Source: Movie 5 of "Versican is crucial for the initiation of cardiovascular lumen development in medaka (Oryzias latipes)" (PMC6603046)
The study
The authors screened ENU-mutagenised medaka (Oryzias latipes), a fish whose transparent embryos develop outside the mother, for mutants affecting embryonic cardiovascular development. They study one recessive mutant, lht, which carries a sequence change in the 3'UTR of the gene for versican, an extracellular matrix proteoglycan, and compare homozygous mutants with wild-type siblings.

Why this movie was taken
It is a representative live recording of the cardiovascular system of one lht mutant embryo at 85 h post-fertilization (hpf). Movie 2 shows a wild-type embryo of the same age; Movie 4 shows an lht mutant at 50 hpf. The caption names no fluorescent marker, and the frames look like transmitted light, so the green tint is probably not a reporter. Single panel; the first frame shows an embryo at low magnification and the last a much closer view. No clock or scale bar is visible in these two frames; frame interval and playback speed are not given. Many frames are repeats (about 460 distinct of 1378).

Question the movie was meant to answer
What do the heart and blood vessels of an lht mutant embryo look like and do at 85 hpf?

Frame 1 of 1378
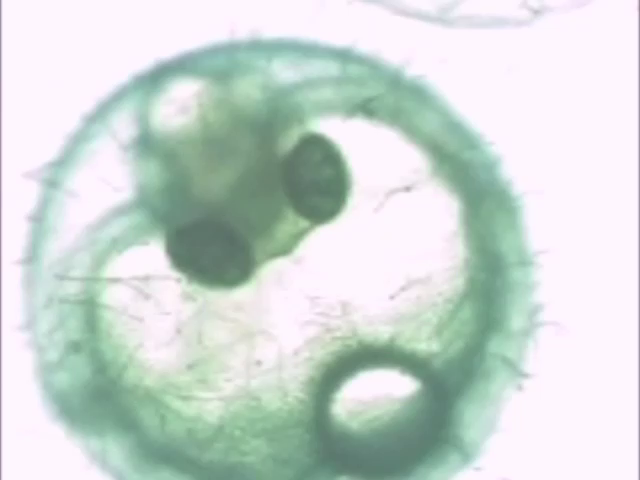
This is a medaka embryo, a homozygous *lht* mutant, still inside its chorion, whose short surface hairs are visible around the rim. The head lies against the large yolk, with two darkly pigmented eyes, and an oil droplet sits in the yolk farther away. In a medaka embryo of this age, the heart normally lies beneath the head, facing the yolk. It pumps blood to the head and trunk, and broad veins running over the yolk carry it back to the heart's inflow end. The beating tube is a muscle layer and an endocardial lining separated by cardiac jelly, a matrix containing versican. In mice, versican loss disrupts this matrix and heart-chamber formation. A 3'UTR change would probably alter how much versican is made rather than the protein itself, so the movie asks what heart and vessels result.

The pigmented eyes and well-formed head show that development has advanced well beyond the formation of the body plan, so the embryo has not simply stopped early. I cannot yet make out a heart chamber or a blood-filled vessel on the yolk. The clear spaces beside the head could be perivitelline fluid or swelling. One still at this magnification cannot settle that, or show whether the heart beats or blood flows.

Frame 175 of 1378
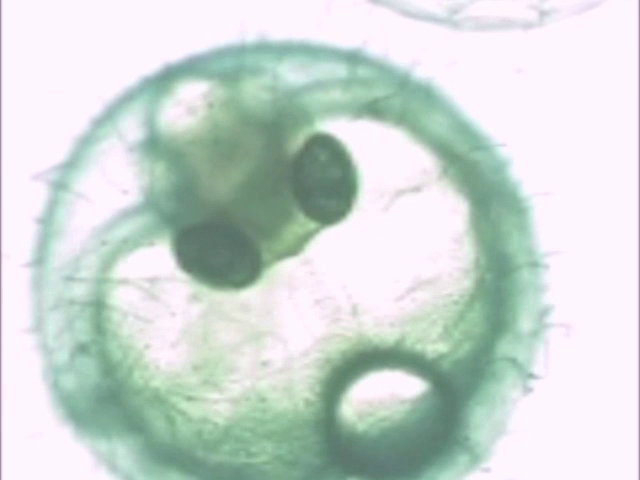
The mutant's heart is already beating, even though no chamber outline can be made out at this magnification. On the yolk between the front of the head and the oil droplet, fine dark texture fades and returns about every 13 frames, roughly 13 times in this interval, while the rest of the yolk and the head do not share this rhythm. The eyes, oil droplet and chorion hairs at times shift together because the whole egg moves, but a shift of the egg could not make one patch of yolk pulse alone. So the heart appears to lie out over the yolk, ahead of the head.

The circulation gives no such sign. In the wild-type embryo of the same age, a broad vein winding over the yolk is alive with moving blood. Here no channel on the yolk shows moving grain; the thin, dark strands to the side keep their shape and are more likely chorion hairs than vessels. That fits poor filling or few red cells, although a thin stream of clear fluid would be missed. The clear pockets around the head persist without pulsing, so I still cannot separate swelling from ordinary perivitelline fluid.

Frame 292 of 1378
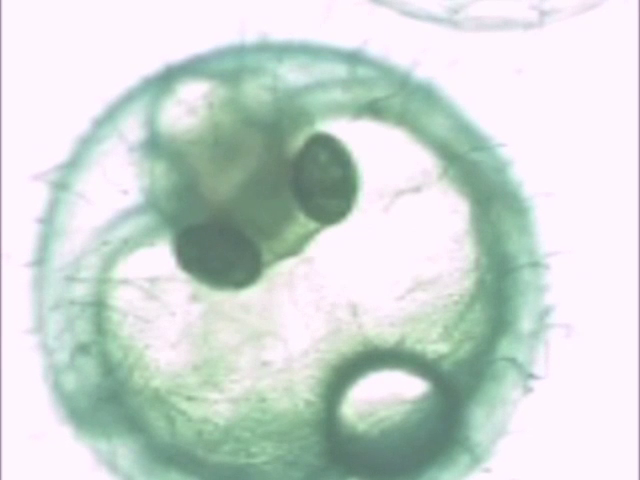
The mutant's heart keeps beating at the same steady pace, about nine beats in this interval. Fine dark texture comes and goes on the strip of yolk between the head and the oil droplet, and nothing else on the yolk follows that rhythm. The strip reaches well beyond the head, so the heart lies exposed over the yolk rather than tucked under the head as in the wild-type embryo of this age. Its walls are still too faint to show chambers.

The eyes, head, yolk and oil droplet keep their shapes and spacing; a passing change of focus sharpens the chorion and then reverses. The trunk does not twitch either, but medaka embryos move only intermittently at this stage, so stillness here does not indicate paralysis.

No blood-filled channel has appeared on the yolk, and the side strands stay fixed, which adds weight to their being chorion hairs. The rounded clear pockets around the head keep their size. That does not count against oedema, because fluid normally builds up over hours.

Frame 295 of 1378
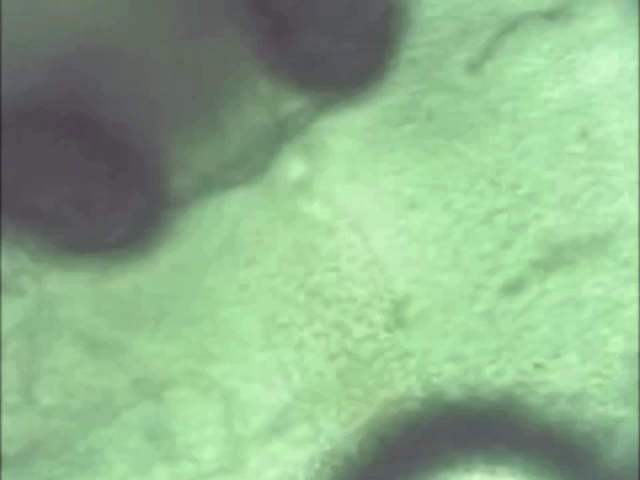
At this closer view, the mutant's heart comes into sight where the yolk was pulsing, although no beat can be read yet because the switch in magnification is a cut rather than growth. A faint, pale band with a thin edge leaves the front of the head between the eyes and crosses the yolk toward the oil droplet. In medaka the inflow end of the heart lies in this area, so the edge is probably one side of the heart, with the wall of the pericardial space as the alternative.

A heart drawn out this far over the yolk differs from the compact heart beneath the head of the wild-type embryo of this age. An altered versican-containing matrix might be the reason, but that is a guess. The granular patch beside the edge could be the heart's own wall, cells inside it or simply yolk-surface texture. No blood-filled vein is evident, and the darker strands are blurred as chorion hairs above the focal plane would be.

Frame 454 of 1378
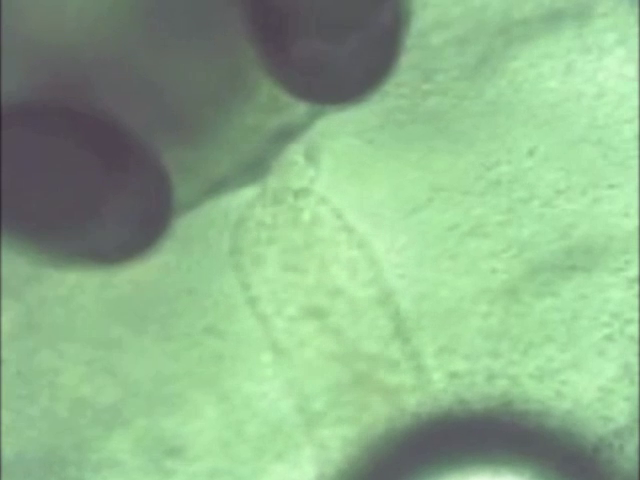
The mutant's heart is clearly beating, about 12 times in this interval at one beat per 13 frames. It is a long tube of two parts: a large, broad part running over the yolk toward the oil droplet, and a small, narrow segment joining it to the front of the head. Again and again the large part draws in from a broad oval to a slim arch and then widens, while the eyes stay still. As it narrows, the small segment rounds and lengthens; as it widens, the junction moves back toward the head. In medaka blood enters from the yolk side, so the large part is probably the atrium and the small one the ventricle. A beating, two-part structure is the heart rather than the pericardial sac.

The parts lie nearly in line. That alone does not prove failed looping, because wild-type medaka hearts are described as linear at 3–5 days [PMC11346936]; the stretch over the yolk is the more unusual feature. Speckle inside the large part changes from moment to moment with beating and focus. No column of blood cells can be followed through the tube or along a yolk vein.

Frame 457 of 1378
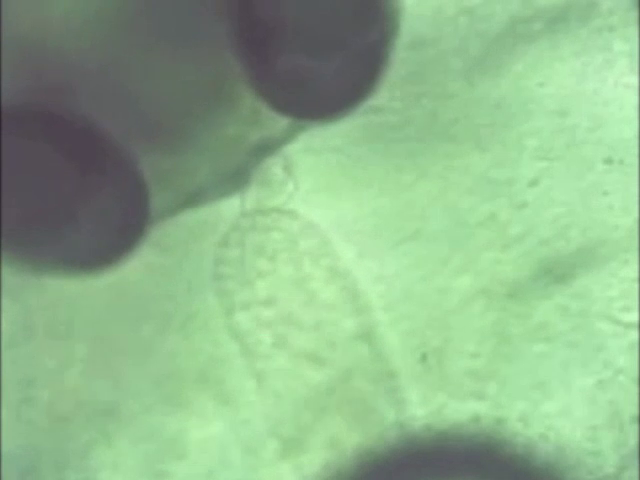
The division of the mutant's heart into two unequal parts is plain here. A curved wall closes off the rounded head end of the large part, and a tight neck joins it to the small, bulb-like segment against the head. In medaka, blood enters on the yolk side and leaves toward the head, which again makes the large part a stretched atrium or inflow region, and the small one a ventricle or outflow. They lie almost in line.

A fine mosaic is clearer within the large part's outline. It may be the cells of a thin, stretched heart wall, or cells and other material inside the chamber. No dense column of blood cells fills either part.

Eyes, oil droplet and heart shift together as focus changes, so this is the egg moving or the recording restarting; no separate contraction shows in so short an interval, although the heart was beating just before.

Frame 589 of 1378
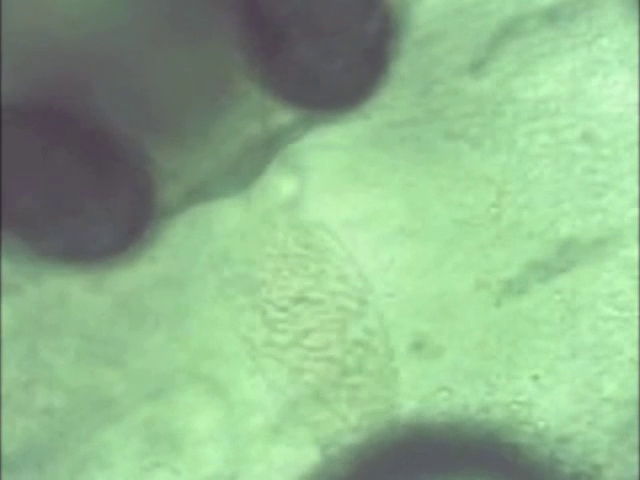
The mutant's heart beats on at the same pace, about ten beats in this interval. The large part, the probable atrium, narrows and widens with each beat, its straight, smooth walls bowing in and out again, and the small segment at the head goes from compact to longer and angular, while the eyes barely move. The rhythm has not faltered since the low-magnification view, so pacemaking survives in this stretched heart.

As focus moves toward the near surface, the speckled texture of the atrium becomes a set of fine grains and folds filling its outline. A thin wall could wrinkle this way as its muscle shortens, but the pattern changes much more between similar moments of successive beats than the still yolk surface does. That also fits loose material, perhaps blood cells, being stirred inside. No blood column moves through either part, so the beating probably drives little cellular circulation.

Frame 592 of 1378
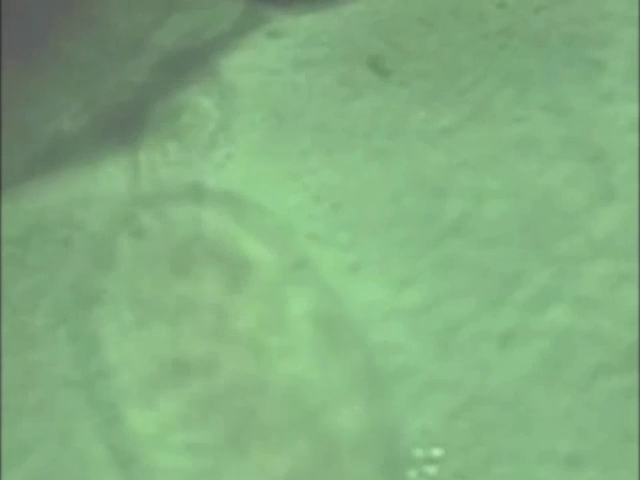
The mutant's heart is seen closer here after another cut in magnification, so its larger size is neither growth nor filling, and no beat can be read across the switch. The large part, probably the atrium or inflow region, ends toward the head in a smooth, closed dome. Between this dome and the head lies the small, rounded segment, the likely ventricle or outflow. The two still lie almost in line along a heart stretched over the yolk.

A pale line runs inside part of the dome's darker outline. It could separate the heart wall from an inner lining, or the heart from a surrounding pericardial layer, but a blurred edge could also look double. The fine grains and folds are less distinct, probably because focus has moved below the near surface. The interior shows vague, patchy shading, with no packed column of blood cells.

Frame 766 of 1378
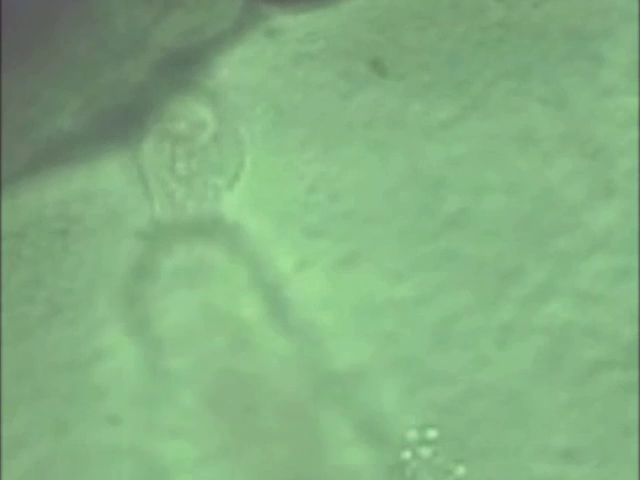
The mutant's heart shows the shape of each beat clearly now, about 13 beats at an unchanged pace. When the large part, the probable atrium, draws in from a broad dome to a narrow arch, the small segment becomes rounder and longer; when the atrium is broad again, the small segment is short against the head. The head edge barely moves, so refocusing cannot explain this. The alternation fits an atrium pushing fluid into a ventricle, meaning that chamber contraction and its electrical coordination survive in the stretched heart. The narrowed atrium's outline looks thicker, as shortening muscle would, though defocus could add to that.

The long ventricle shows a thin outer wall around a beaded inner strand, possibly endocardium separated by cardiac jelly or fluid. This pattern returns almost unchanged beat after beat, so it is a fixed structure and not passing blood cells. The patchy grain inside the atrium, by contrast, is largely rearranged at each beat although the wall returns to the same place. Loose cells churning inside are a likely explanation, but none can be followed across the neck.

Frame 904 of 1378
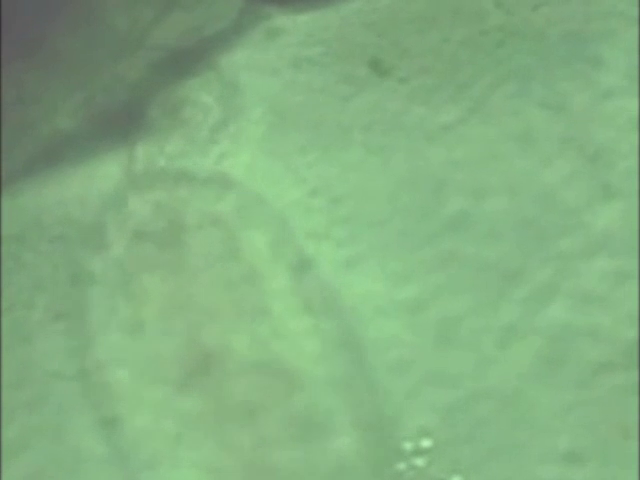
The mutant's heart keeps beating regularly, about 11 times in this interval, and each beat runs in the same order. The junction first moves toward the yolk as the ventricle lengthens, while the yolk-side atrium is still broad; the atrium then narrows abruptly from a broad dome to an arch, and the ventricle reaches its longest. Next the ventricle shortens, the junction returns toward the head and the atrium widens. Both then rest, atrium broad and ventricle short, for somewhat under half the cycle. So the chambers are not simply mirror images: the ventricle probably begins to relax before the atrium contracts, and its shortening then tugs the junction over the refilling atrium.

Near the narrowest point the head end of the atrium can show an arch inside a wider outline. That could be an inner lining separated by cardiac jelly, or the head end staying contracted while the rest relaxes. The atrium holds shifting, blurred shading, and no blood cells visibly pass the neck, so useful output remains unproven.

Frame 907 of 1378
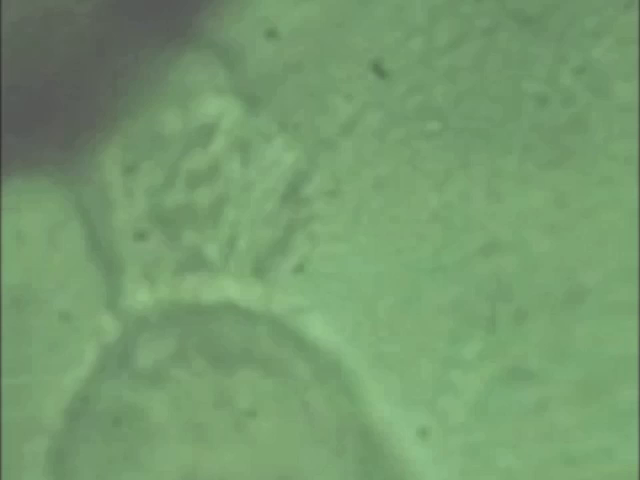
The mutant's ventricle is seen long and broad after what looks like another cut, with sharper focus, so its size difference from the previous frame cannot be read as one filling stroke. A small rounded cap between it and the head is probably the outflow tract. That makes the middle segment the ventricle, with three parts lying nearly in line.

Inside the ventricle, irregular strands and darker gaps suggest a folded endocardial lining or uneven inner muscle surface, though folds of the near wall would look similar. A pale band separates it from the atrium's smooth dome and continues along the atrial wall. This could be cardiac jelly or fluid, but a refraction halo is also possible. The few sharp, dark specks inside resemble those outside, so they are not good evidence of blood cells.

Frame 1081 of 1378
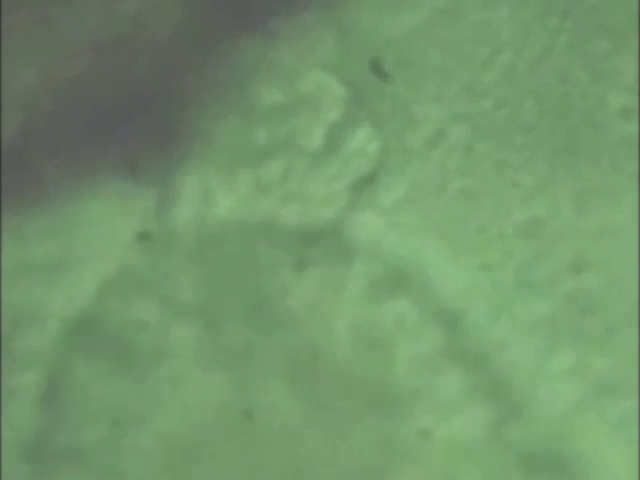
The mutant's ventricle keeps lengthening and shortening, about 13 times in this interval. When the atrium narrows, the ventricle stretches toward the yolk and fine lines run along it; when the ventricle shortens toward the head, its contents crowd into thick, rounded folds while the atrium broadens behind it. The ventricle is short again now. This crumpling fits active muscle shortening that gathers a loose inner lining, rather than the atrium simply pressing on it, and the junction between the chambers is pulled headward like a piston.

When focus reaches the near surface of the atrium, a cell-like mosaic fills its outline but does not extend beyond it, so it belongs to the heart and not to the yolk. It is not simply a fixed sheet of wall cells: the pattern changes from beat to beat, and even while the wall is nearly at rest. Loose cells stirred inside the atrium would do this, although changing focus makes repeats harder to recognise here. The ventricle is often blurred when the mosaic is sharp, so it may lie somewhat deeper.

No recognisable blood cells cross the junction, so the beating still does not prove useful flow.

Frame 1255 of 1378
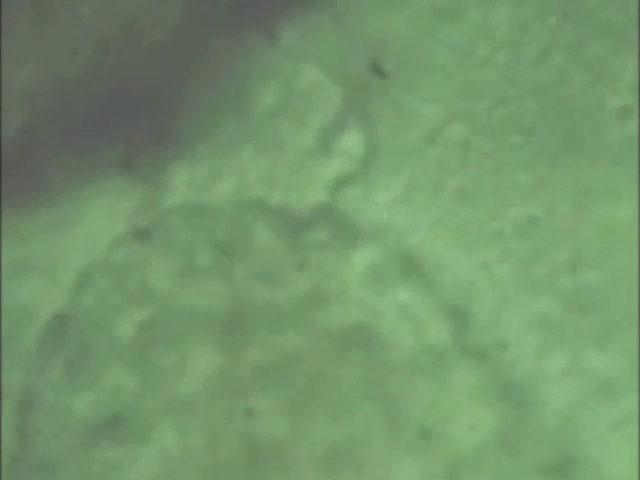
The mutant's heart keeps up its two-chamber beat, about 13 more times. In each beat the ventricle stretches toward the yolk as the atrium narrows, with a taut side wall and its inner strands spread apart, and then shortens against the head as the atrium broadens. The broad-atrium, short-ventricle state lasts about two-fifths of the cycle, much longer than the fully stretched one, so it is the heart's resting shape between beats.

The shortened ventricle now has a notched side and lumpy contents, consistent with contracting muscle buckling a loose inner lining. The relaxed atrium has an uneven, beaded rim that does return with the beat. The patches of mosaic within it do not reliably come back to the same places, which favours material moving inside the chamber over cells fixed in a wall, although drifting focus limits that test.

Ventricular folds and atrial mosaic are sharp together here, which weakens my earlier inference that the ventricle lies deeper. I still see no blood cells crossing the junction, so the chambers beat without demonstrated useful flow.

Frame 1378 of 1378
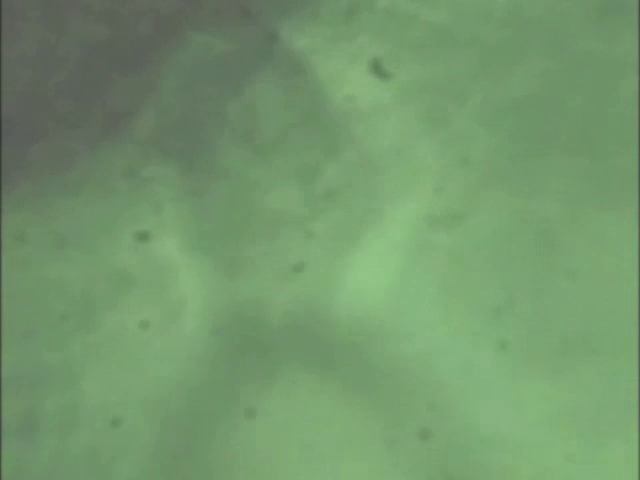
The mutant's heart beats to the end, with the ventricle stretching toward the yolk and shortening toward the head about nine more times. Part-lengthened ventricles are seen while the atrium is still fairly broad, so the shape changes are graded. Each time the ventricle is long and in focus, the same parallel ridges beside a rounded, cell-like patch reappear. Parts of the wall or its lining, unfolding and refolding, explain this better than passing blood cells.

By the last frame the ventricle is at its longest and the atrium a narrow arch, consistent with ventricular filling during atrial contraction. The heart is blurred there while the small specks stay sharp and in place, so those specks are on the optics and are not blood cells.

Across the movie, this mutant has a steady, two-chambered heart drawn out in a nearly straight line over the yolk, with no blood flow that can be followed out of it. The atrium may hold loose cells that are stirred at each beat. A versican-related matrix defect could explain the shape, but this movie does not test that.

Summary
The *lht* mutant's heart beats steadily with two coordinated chambers throughout the movie, but it is drawn out in a nearly straight line over the yolk, and no blood flow can be followed out of it. The movie gives no time scale, so events can be placed only by frame, all at about 85 hpf. In frames 1–292, a strip of yolk between head and oil droplet already pulses about every 13 frames, though no chamber is resolved and no yolk vein shows moving blood. From 295, closer views reveal the heart there: a large part, probably the atrium, joined almost in line to a smaller part, probably the ventricle. It beats about 12 times by 454 and ten more by 589.

From 592 the cycle can be read in order. The ventricle begins to lengthen toward the yolk, the atrium narrows abruptly, then the ventricle shortens toward the head as the atrium broadens. This resting shape, broad atrium and short ventricle, lasts about two-fifths to half of each beat. The rhythm is unchanged to frame 1378, which ends with a long ventricle and a narrow atrium. The order fits atrial filling of the ventricle, with contraction and coordination retained. Size differences across the magnification cuts are not growth.

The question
The movie answers this partly. For the heart, the answer is fairly clear: it is elongated, with a large-looking atrium, a small ventricle and sustained alternating contraction (frames 295–1378). The wild-type embryo of the same age has a compact heart tucked beneath the head, so the stretch over the yolk is a real difference. Poor looping is likely but less certain: medaka hearts are described as still linear at 3–5 days [PMC11346936], and the two embryos are seen from different angles.

For the vessels, the answer is weaker but useful. Blood visibly moves in a broad yolk vein of the wild-type embryo, whereas only the heart changes on the mutant's yolk (frames 1–589). This argues against normal cellular flow there, but clear fluid or sparse cells could escape detection. Trunk vessels are never shown closely. The mutant beats about every 13 file frames and the wild type about every 16; this means a faster heart only if both movies share a frame rate. Output and oedema remain unresolved, and versican's role is untested here.

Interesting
1. The heart beats without visible blood-cell flow across the chamber junction. Blood cells may be few or held upstream, or pumping may be ineffective. I am fairly confident that no dense stream crosses the yolk surface in view, but unsure why. Haemoglobin staining would locate red cells, and injected fluorescent tracer would test flow.

2. The ventricle changes strongly in length, and its inner strands crowd into folds as it shortens (907, 1081, 1255), returning in much the same pattern at each beat. This could reflect a loose endocardium or altered cardiac jelly, with high confidence in the motion and low confidence in the tissue. High-speed light-sheet imaging with separate muscle and endocardial reporters, plus hyaluronan and versican staining, would distinguish lining from wall folds in mutants and siblings.

3. A mosaic fills the atrial outline, but its pattern is largely rearranged between beats (592–904 and later), while the atrial wall and ventricular strands return. That fits loose cells churned inside the atrium better than a fixed sheet of wall cells; confidence is low to moderate, because small focus changes also alter the pattern. A red-cell reporter with a membrane label, filmed at high speed, would separate contents from wall, and briefly stopping the heart would show whether the grains settle.

